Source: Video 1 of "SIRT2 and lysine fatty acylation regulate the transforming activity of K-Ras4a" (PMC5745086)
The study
The authors work with cultured mammalian cells and ask whether Ras proteins, small GTPases that act as signalling switches, carry fatty acyl groups on lysines near their C-terminus, whether the deacylase SIRT2 can remove them, and whether this matters for where Ras is in the cell and what it does.

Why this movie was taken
It is the wild-type reference in a set of three movies; the other two show K-Ras4a mutants with changed C-terminal lysines (3KR) or a changed cysteine (C180S). Human HEK293T cells were transfected for 24 hr with K-Ras4a carrying GFP at its N-terminus, so green shows the tagged, overexpressed K-Ras4a; no other structure is labelled. Live confocal imaging at 37°C and 5% CO2, one single plane, one image per second for 1 min. Single panel, 512 by 512 pixels; no clock or scale bar is visible in the frames supplied. The file has 450 frames, about 104 of them distinct, so file frames do not map simply onto the stated 1 s interval.

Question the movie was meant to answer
Where in the cell is wild-type K-Ras4a, and how does its distribution change, if at all, over one minute?

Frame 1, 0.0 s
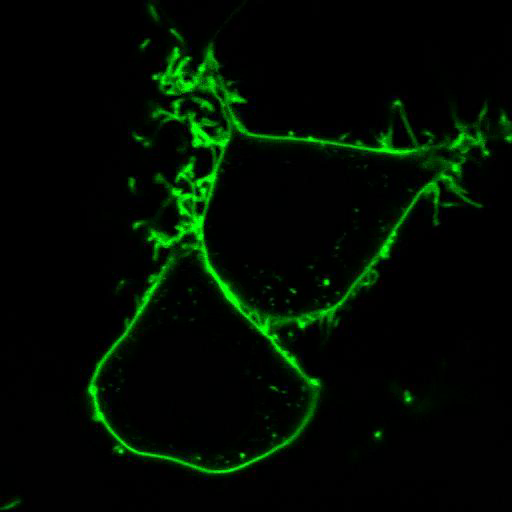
K-Ras4a is a GTPase switch that signals from membranes, and its flexible C-terminal tail determines which membrane it occupies. From other work, the tail carries a permanent farnesyl group, a reversible palmitate on C180 and a two-part stretch of positively charged lysines; palmitate and lysines can each bring it to the plasma membrane (PMC8479197). A cycle of palmitate addition and removal carries the related N-Ras and H-Ras between Golgi and cell surface (PMC8010249), and K-Ras4a may partly share it. The study asks whether fatty acylation of the tail lysines, reversed by SIRT2, adds another control. This wild-type movie sets the baseline for the 3KR and C180S mutants.

Here, two neighbouring HEK293T cells hold most of their GFP-K-Ras4a at the plasma membrane, as continuous thin outlines that meet along their contact. The dark interiors, nuclei included, argue that little of the protein is soluble. The cells also carry it into slender, branching protrusions, densest beside the upper cell and at its far tip; these probably look bright because much folded membrane lies close together, not because Ras is necessarily concentrated there. Detached rods are likely protrusions crossing this single plane. Sparse cytoplasmic puncta, many near the cell edge, are probably endosomes or transport vesicles, but without an organelle marker their identity and direction of traffic remain open.

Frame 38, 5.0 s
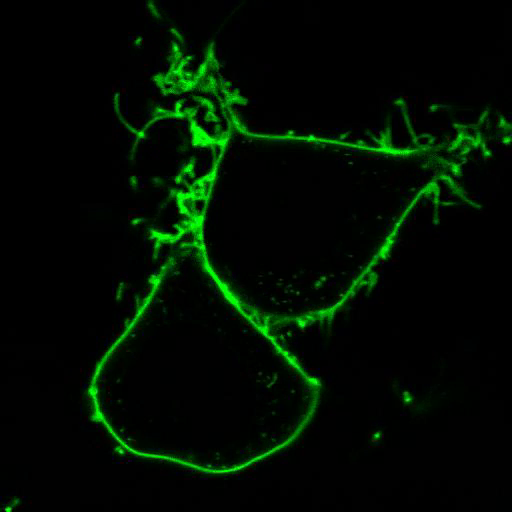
The cells keep K-Ras4a at the plasma membrane while the membrane beneath it moves. Both cell outlines and their shared contact hold shape, so the surface pool looks steady, although an even outline cannot reveal individual molecules diffusing or exchanging.

Beside the upper cell, an isolated rod becomes part of a long, curved protrusion, joined by 5.0 s to the membrane network and forked or crossed at its bend. This supports the earlier reading of the rods as protrusions cut by the focal plane. Most of its outer length appears within about a second, by 1.9 s, which is probably too fast for actin-driven growth; a flexible filopodium swinging into the plane fits better.

Inside, most puncta rearrange from one image to the next, but two structures last. In the upper cell, the brightest punctum stays in one place and by 5.0 s stretches into a dimmer, double shape, perhaps a cluster coming apart or tilting. In the lower cell, a short tubule, about a tenth of the cell's width long, lies just inside the contact from 1.9 s and turns through a range of angles while staying there. It is probably a tubular endosome or carrier held at one point or on a short track.

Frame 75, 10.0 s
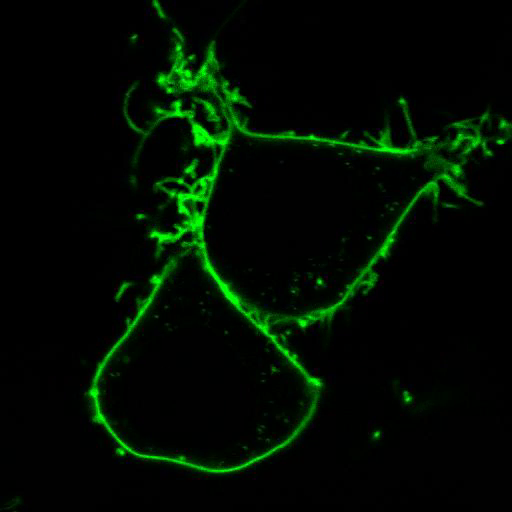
The upper cell's protrusions keep swinging while K-Ras4a stays on their membrane. The outer arm of the long curved filopodium fades at 7.1–8.0 s and is clear again by 9.1 s, now bowed with its tip leaning back toward the cell. The bright spot where it met the arc is gone by 8.0 s, leaving the arc to run smoothly into its lower limb. This favours two protrusions touching or crossing over a true branch. Nearer the cell body, blurred fragments sharpen into a loop joined to the network, probably by bending into the plane.

Inside the upper cell, the stretched double punctum is compact again by 7.1 s and then stays put, so it is more likely one anchored compartment or tight cluster changing shape or focus than vesicles meeting by chance; smaller puncta around it keep changing. In the lower cell, the tubule inside the contact goes on swinging until 9.1 s, then shows only as a bright spot at 10.0 s, as a tubule turned end-on or drawn up would. A spot also appears against that cell's far margin by 6.0 s and remains, perhaps a docked carrier or a small fold; no fusion is resolved. The main surface pool is unchanged.

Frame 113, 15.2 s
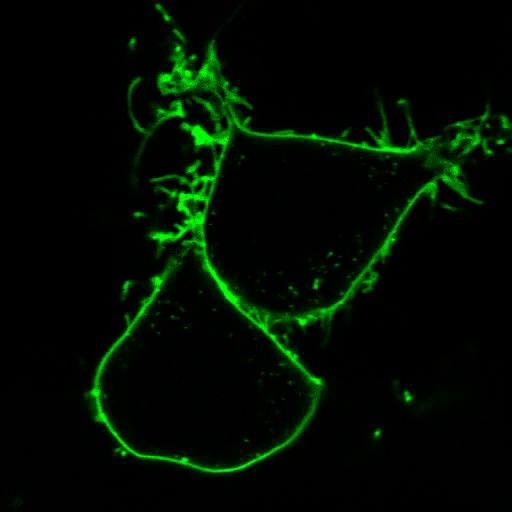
K-Ras4a remains on the plasma membrane of both cells, and the clearest change is again in membrane shape. The loop beside the upper cell opens: its two strands meet at their outer end at 10.0 s but are separate, free-ended fingers by 14.4 s. It was therefore probably two filopodia touching or overlapping in the plane, not a true loop. Nearby, the long arc loses its visible link to the bright membrane patch by 14.4 s, through bending out of focus or a contact coming apart. Its outer arm dims, then returns with its tip curled toward the cell, and near the cell's far tip another slender filopodium becomes visible over much of its length.

The compact bright punctum in the upper cell keeps its place while smaller ones around it change at almost every frame. This favours a tethered compartment among mobile carriers, although these samples are too sparse to track individual carriers. No net shift of K-Ras4a from surface to interior is evident.

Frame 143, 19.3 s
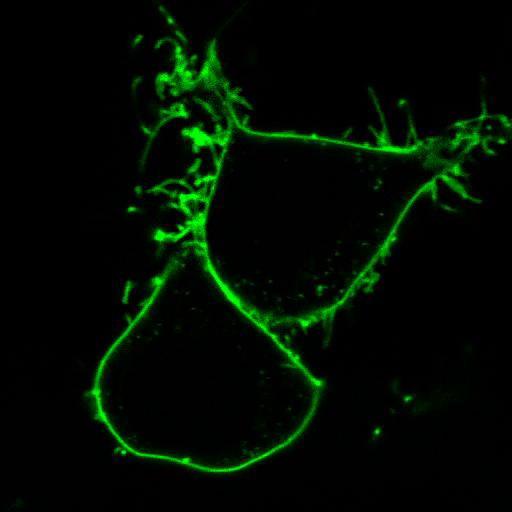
The cells keep K-Ras4a on the plasma membrane while the protrusions and internal carriers go on moving. The long filopodium's outer arm dims from about 17 s and is reduced to fragments by 19.3 s, while the inner arc it met stays sharp. Two parts of one rigid branch would be less likely to leave focus so independently, which again favours two crossing protrusions. The neighbouring fingers converge at their outer ends from about 17.2 s, as expected of flexible filopodia that touch or overlap repeatedly. At the upper cell's apex, a hooked filopodium also comes into view by 19.3 s.

In the lower cell, a short tubule is again visible just inside the contact with the upper cell at 17.2 s, close to where one swung in the first seconds, and is still there at 19.3 s with one end against the membrane. It is probably the same flexible tubule back in focus, or another at the same site, but a membrane infolding is not excluded. The upper cell's compact punctum brightens and rounds up to 18.2 s, then becomes dimmer and looser at 19.3 s as it starts to shift toward the cell's base, so a movable cluster fits better than a fixed body.

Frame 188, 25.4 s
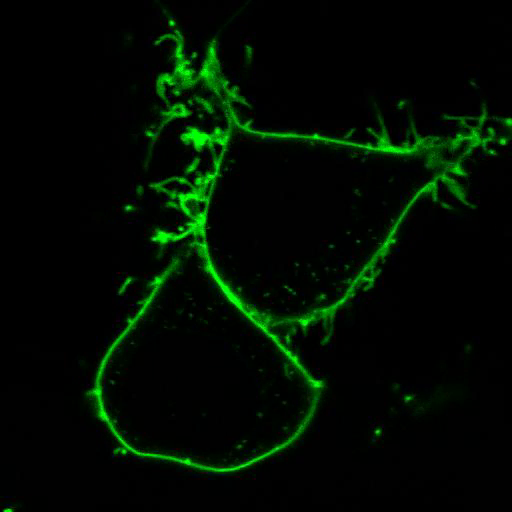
The cells keep K-Ras4a at the plasma membrane while one internal compartment moves visibly toward the surface. In the upper cell, the compact punctum leaves the place it had held and travels about two of its own widths toward the cell's base between 18.2 and 21.3 s, regaining brightness on the way. It dims at 22.3 s, is only a faint haze at 23–24 s, and a weaker spot stands in its new position at 25.4 s. It has probably been moved as a unit and then tilted through focus, so the earlier tether was not permanent. It stops short of the membrane, and no fusion is resolved. Small puncta elsewhere brighten for a single image, such as one near the far tip at 23.3 s, as expected of carriers crossing a thin plane within about a second.

The tubule just inside the lower cell's contact remains recognisable and swings, with one end at the membrane, until by 25.4 s it lies at a new angle. Its persistence since 17.2 s favours a flexible tubule or infolding held near the membrane over a passing vesicle.

Outside, the two fingers stay joined at their outer ends throughout, so they may now adhere rather than merely overlap. A new rod, faint at first, strengthens beside the upper cell's apex, probably a protrusion swinging into the plane.

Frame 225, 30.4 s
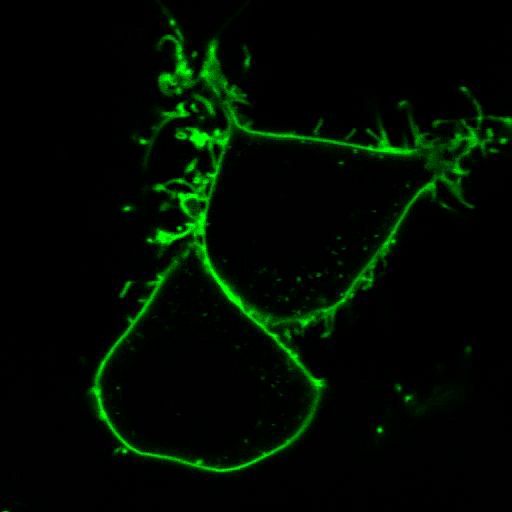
The cells keep K-Ras4a at the plasma membrane while its filopodia go on bending. On the upper cell's smooth free edge, a bright spot persists until about 28 s, then a spike rises beside it and stands as a short rod by 30.4 s. This could be actin-driven growth, but extension within about 2 s fits better with an existing filopodium tilting into the plane. The slender filopodium at the far tip also changes from nearly straight to curved.

Beside the upper cell, one lobe of the bright membrane patch resolves from about 28 s into a ring with a dark centre. It is probably a curled protrusion or small bleb, which supports folded membrane as the reason for the patch's brightness.

Inside the lower cell, the hooked tubule is no longer recognisable from about 28 s and only scattered puncta remain there, weakening the earlier idea that it was stably held; fragmentation cannot be told from loss of focus. Puncta keep changing in both cells without a visible net shift of K-Ras4a inward.

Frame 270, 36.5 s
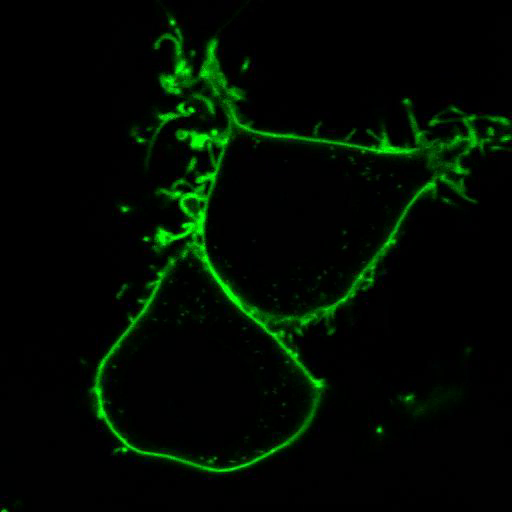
The cells keep K-Ras4a at the plasma membrane while contacts between their filopodia break and bend. Beside the upper cell, the two fingers that had shared an outer end since about 17 s are still joined at 33.5 s and clearly apart by 35.6 s. By 36.5 s one is a short hook and the other a free finger, so my suggestion that they adhered now looks weak; any contact was loose or only apparent. At the far tip, the long arched filopodium drops toward its neighbours within one image, between 34.5 and 35.6 s, probably pivoting at its base. The spike on the free edge has not lengthened, which favours tilting over sustained growth. The ring keeps its dark centre until about 35.6 s, then looks nearly filled at 36.5 s, as a curled or hollow protrusion would when the plane cuts through its wall.

Inside, puncta become more evident toward the upper cell's far tip and below the lower cell's junction with its neighbour. Carriers may be moving there or drifting into the plane; neither cell shows net loss of surface K-Ras4a.

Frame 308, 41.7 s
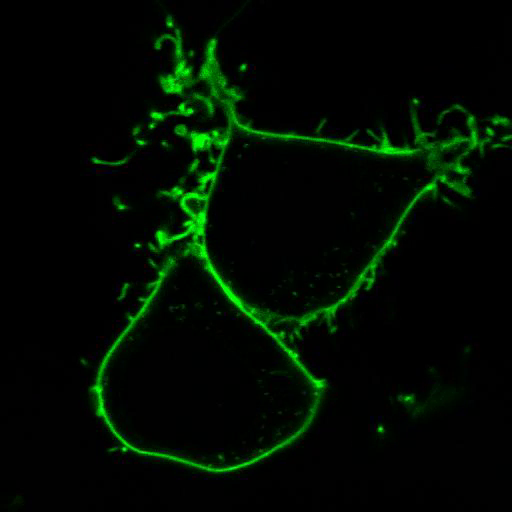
The cells hold K-Ras4a steadily at the plasma membrane while one long filopodium beside the upper cell bends sharply. Its outer half hangs faintly toward the lower cell until about 38 s and sharpens by 39.9 s. Its end kinks outward at 40.9 s and shows as a bright, curved segment away from the cell by 41.7 s, with the stretch behind it reduced to fragments. Neighbouring protrusions move far less, so local bending, by thermal motion or forces on its actin core, is more likely than bulk flow, although a longer filopodium would also yield more easily.

One filopodium can thus lose its middle from focus while its tip stays sharp, so the earlier argument for two crossing protrusions from independent fading is weaker. At the far tip, the dropped filopodium rises into an arch again by 41.7 s, showing reversible flexing.

The upper cell's puncta near the far tip thin out by 41.7 s, so their rise at 36.5 s was transient, probably carriers passing through the plane.

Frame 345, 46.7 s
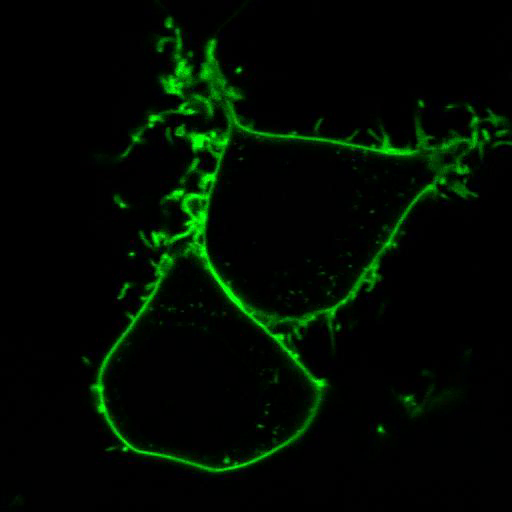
The cells still hold K-Ras4a at the plasma membrane, and the long filopodium now shows most of its length as one process. Its curved outer segment stays sharp until 45.7 s, then almost vanishes by 46.7 s as the fragmented stretch behind it joins into a continuous strand back to the membrane network. The filopodium has probably tilted through the thin plane, bringing its middle into focus and carrying its tip out, so retraction is not needed. The far-tip arch is whole until 45.7 s and broken by 46.7 s, while a thin spike appears on the upper cell's lower edge.

At the lower cell's apex, a diffuse membrane patch resolves into a small, hollow outline by about 45 s, probably a fold or bleb.

Inside the lower cell, two lasting structures come into view among changing puncta. A short tubule lies again just inside the contact, faint from 41.7 s and clear from 44.7 s, at the site where one swung in the first seconds; this supports a tubular compartment that belongs there and passes in and out of focus. Below it, a compact bright punctum is new at 44.7 s and stays in place. A third spot, on the basal stretch of membrane, is bright by 42.6 s but slides back and forth along it, so it is not firmly docked; fusion is not resolved.

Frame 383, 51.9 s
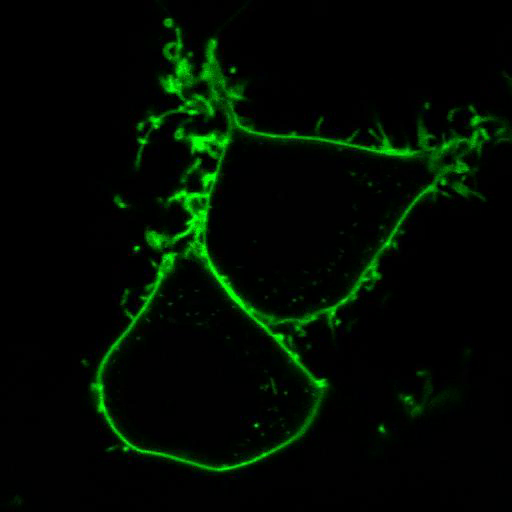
The cells still hold K-Ras4a at the plasma membrane, and the short protrusions where they meet are now changing shape. Two or three fingers there crowd together and form one rounded lobe by 49.8 s that lasts to the end of this interval. They have probably folded over one another or tilted end-on, although local swelling of one tip could look similar. At the upper cell's apex, the hooked filopodium tightens until it closes into a ring by 50.8 s, which shows that a filopodium can make a ring by curling, with no bleb needed. The ring nearer the cell body narrows into an angular loop, as expected of another flexible, curled protrusion. In HEK293T cells, filopodia are known to rotate and sweep, which has been tied to twisting of their actin core (PMC8960877). The long filopodium swings its tip in toward the upper cell, while the spike on that cell's lower edge fades, so it too was probably tilting through focus.

Inside the lower cell, the tubule near the contact is present in every image, keeping its length while it turns, so it is one persistent, flexible structure rather than a series of passing carriers. The compact punctum below it also stays in place. The spot on the basal membrane is lost by 49.8 s, so only that one gives reason to doubt lasting attachment.

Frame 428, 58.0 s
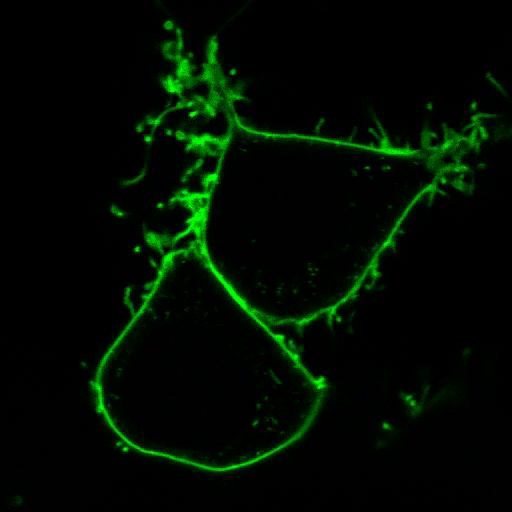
The cells still hold K-Ras4a at the plasma membrane as the minute closes, and the lower cell's apex now reads more clearly as surface membrane. There, the small hollow outline flattens and a strand beside it, faint at first, becomes a nearly continuous bridge to the cell contact by 55.9–58.0 s. The fold has probably unfolded or tilted, bringing the cell's margin into the plane; new membrane delivery is not needed.

The long filopodium's outer arm lengthens smoothly in view from about 54.8 s, then its end curls away from the upper cell by 58.0 s. Bending into focus again fits better than growth, since it has shown similar curves before.

Inside, puncta regroup near the upper cell's base. In the lower cell, the tubule and the compact punctum below it remain throughout, the tubule still pivoting about nearly the same place, so part of the internal pool is lasting and held, not only restless. Over the minute, the signal along the smooth margins falls by about a tenth, close to the 8% fall of the whole field, as bleaching or slow focus drift would give, and the interiors of the two cells show no shared rise. Wild-type K-Ras4a thus shows a steady surface pool and a small internal one, with no visible net transfer; balanced exchange between them remains possible but unmeasured.

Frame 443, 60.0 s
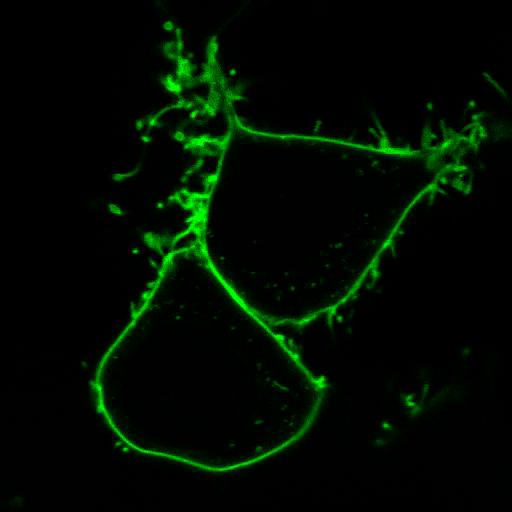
The cells end the minute with K-Ras4a still on the plasma membrane, while the structures carrying it keep rearranging. On the lower cell's free edge near the junction, a hooked filopodium stands clear until 58.6 s and is gone in the next distinct image, at 58.9 s, leaving only short bumps along the margin. Loss within about a second is probably too fast for retraction by actin disassembly, so it more likely folded against the cell or swung out of the plane. The long filopodium's middle also fades while its curled tip stays visible and shifts slightly, as before.

Inside the upper cell, the puncta grouped near the base are scattered by 58.9 s, so that regrouping was brief. In the lower cell, the short tubule persists but changes angle, which supports a flexible, mobile carrier, while puncta below it thin out. These changes show carriers moving or leaving focus, not a measurable transfer of K-Ras4a to or from the surface.

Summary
K-Ras4a signals from membranes. From other work, farnesyl, reversible palmitate and basic lysines in its tail place it at the inner leaflet of the plasma membrane. Both HEK293T cells keep most of their GFP-K-Ras4a there from 0.0 to 60.0 s, along smooth margins, their shared contact and many thin protrusions. The smooth margins dim by about a tenth, close to the 8% fall of the whole field, so the surface pool looks steady while the membrane carrying it moves. The long filopodium beside the upper cell bends repeatedly, notably at 38–47 s and 55–58 s, and neighbouring fingers meet from about 17 s and separate by 36 s. Most such changes are probably flexing through a thin focal plane rather than growth or retraction. A small internal pool has two parts. Most puncta change from one image to the next, but some structures last: the upper cell's compact punctum stays put for about 18 s, then shifts toward the cell's base and fades by 24 s; a short tubule inside the lower cell's contact pivots in view at 2–9, 17–27 and 45–60 s; and a compact punctum below it holds its place from 45 s to the end. These are probably endosomes or transport carriers. No net movement between interior and surface is visible.

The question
Wild-type K-Ras4a is mainly at the plasma membrane, including protrusions, with a minor pool in cytoplasmic puncta and short tubules; the rest of the interior is dark. The frames at 0.0, 15.2, 30.4, 46.7 and 60.0 s show this pattern kept throughout while protrusions and puncta rearrange. The companion movies show what another distribution looks like: the main 3KR cell holds more and brighter puncta with a steady internal cluster, and the main C180S cell fills reticular membranes and outlines its nucleus. With so few cells each, these are illustrations, not statistics. The movie answers the location question clearly for this plane of two overexpressing cells. It answers the question of change only partly: a large redistribution is absent, but a steady outline could hide balanced exchange, and bending, focus and traffic are hard to separate. Without organelle markers the puncta stay unidentified, and this movie alone cannot test lysine acylation or SIRT2.

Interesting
1. The upper cell's protrusions crowd one flank and its far tip, while its smooth free edge bears few and the lower cell's basal margin is nearly bare. This could reflect local Rac or Cdc42 activity, or retraction fibres left by a withdrawing edge. I am sure of the pattern in this plane, not its cause. Test with z-stacks, an actin marker, GTPase sensors and a membrane-only GFP control.

2. At the upper cell's apex, a filopodium that is an open hook from 19 s tightens into a closed ring by 51 s, so at least one ring arises by curling; the ring near the cell body at 30.4 s may be another. Twisting of the actin core could drive it, since HEK293T filopodia are known to rotate (PMC8960877). Confidence is moderate for curling and low for its cause, because tilting adds to the effect. Test with fast volumetric imaging, an actin marker and varied light dose.

3. The lower cell's tubule keeps nearly the same place and a length of about a tenth of the cell's width at 2–9 s and again at 45–60 s, and one lies closer to the contact at 17–27 s. It could be one tethered recycling tubule passing in and out of focus, or a site where tubules form repeatedly. Confidence is moderate that the site is preferred, low that it is one object. Test with Rab11, transferrin or microtubule markers, and photoactivated K-Ras4a.

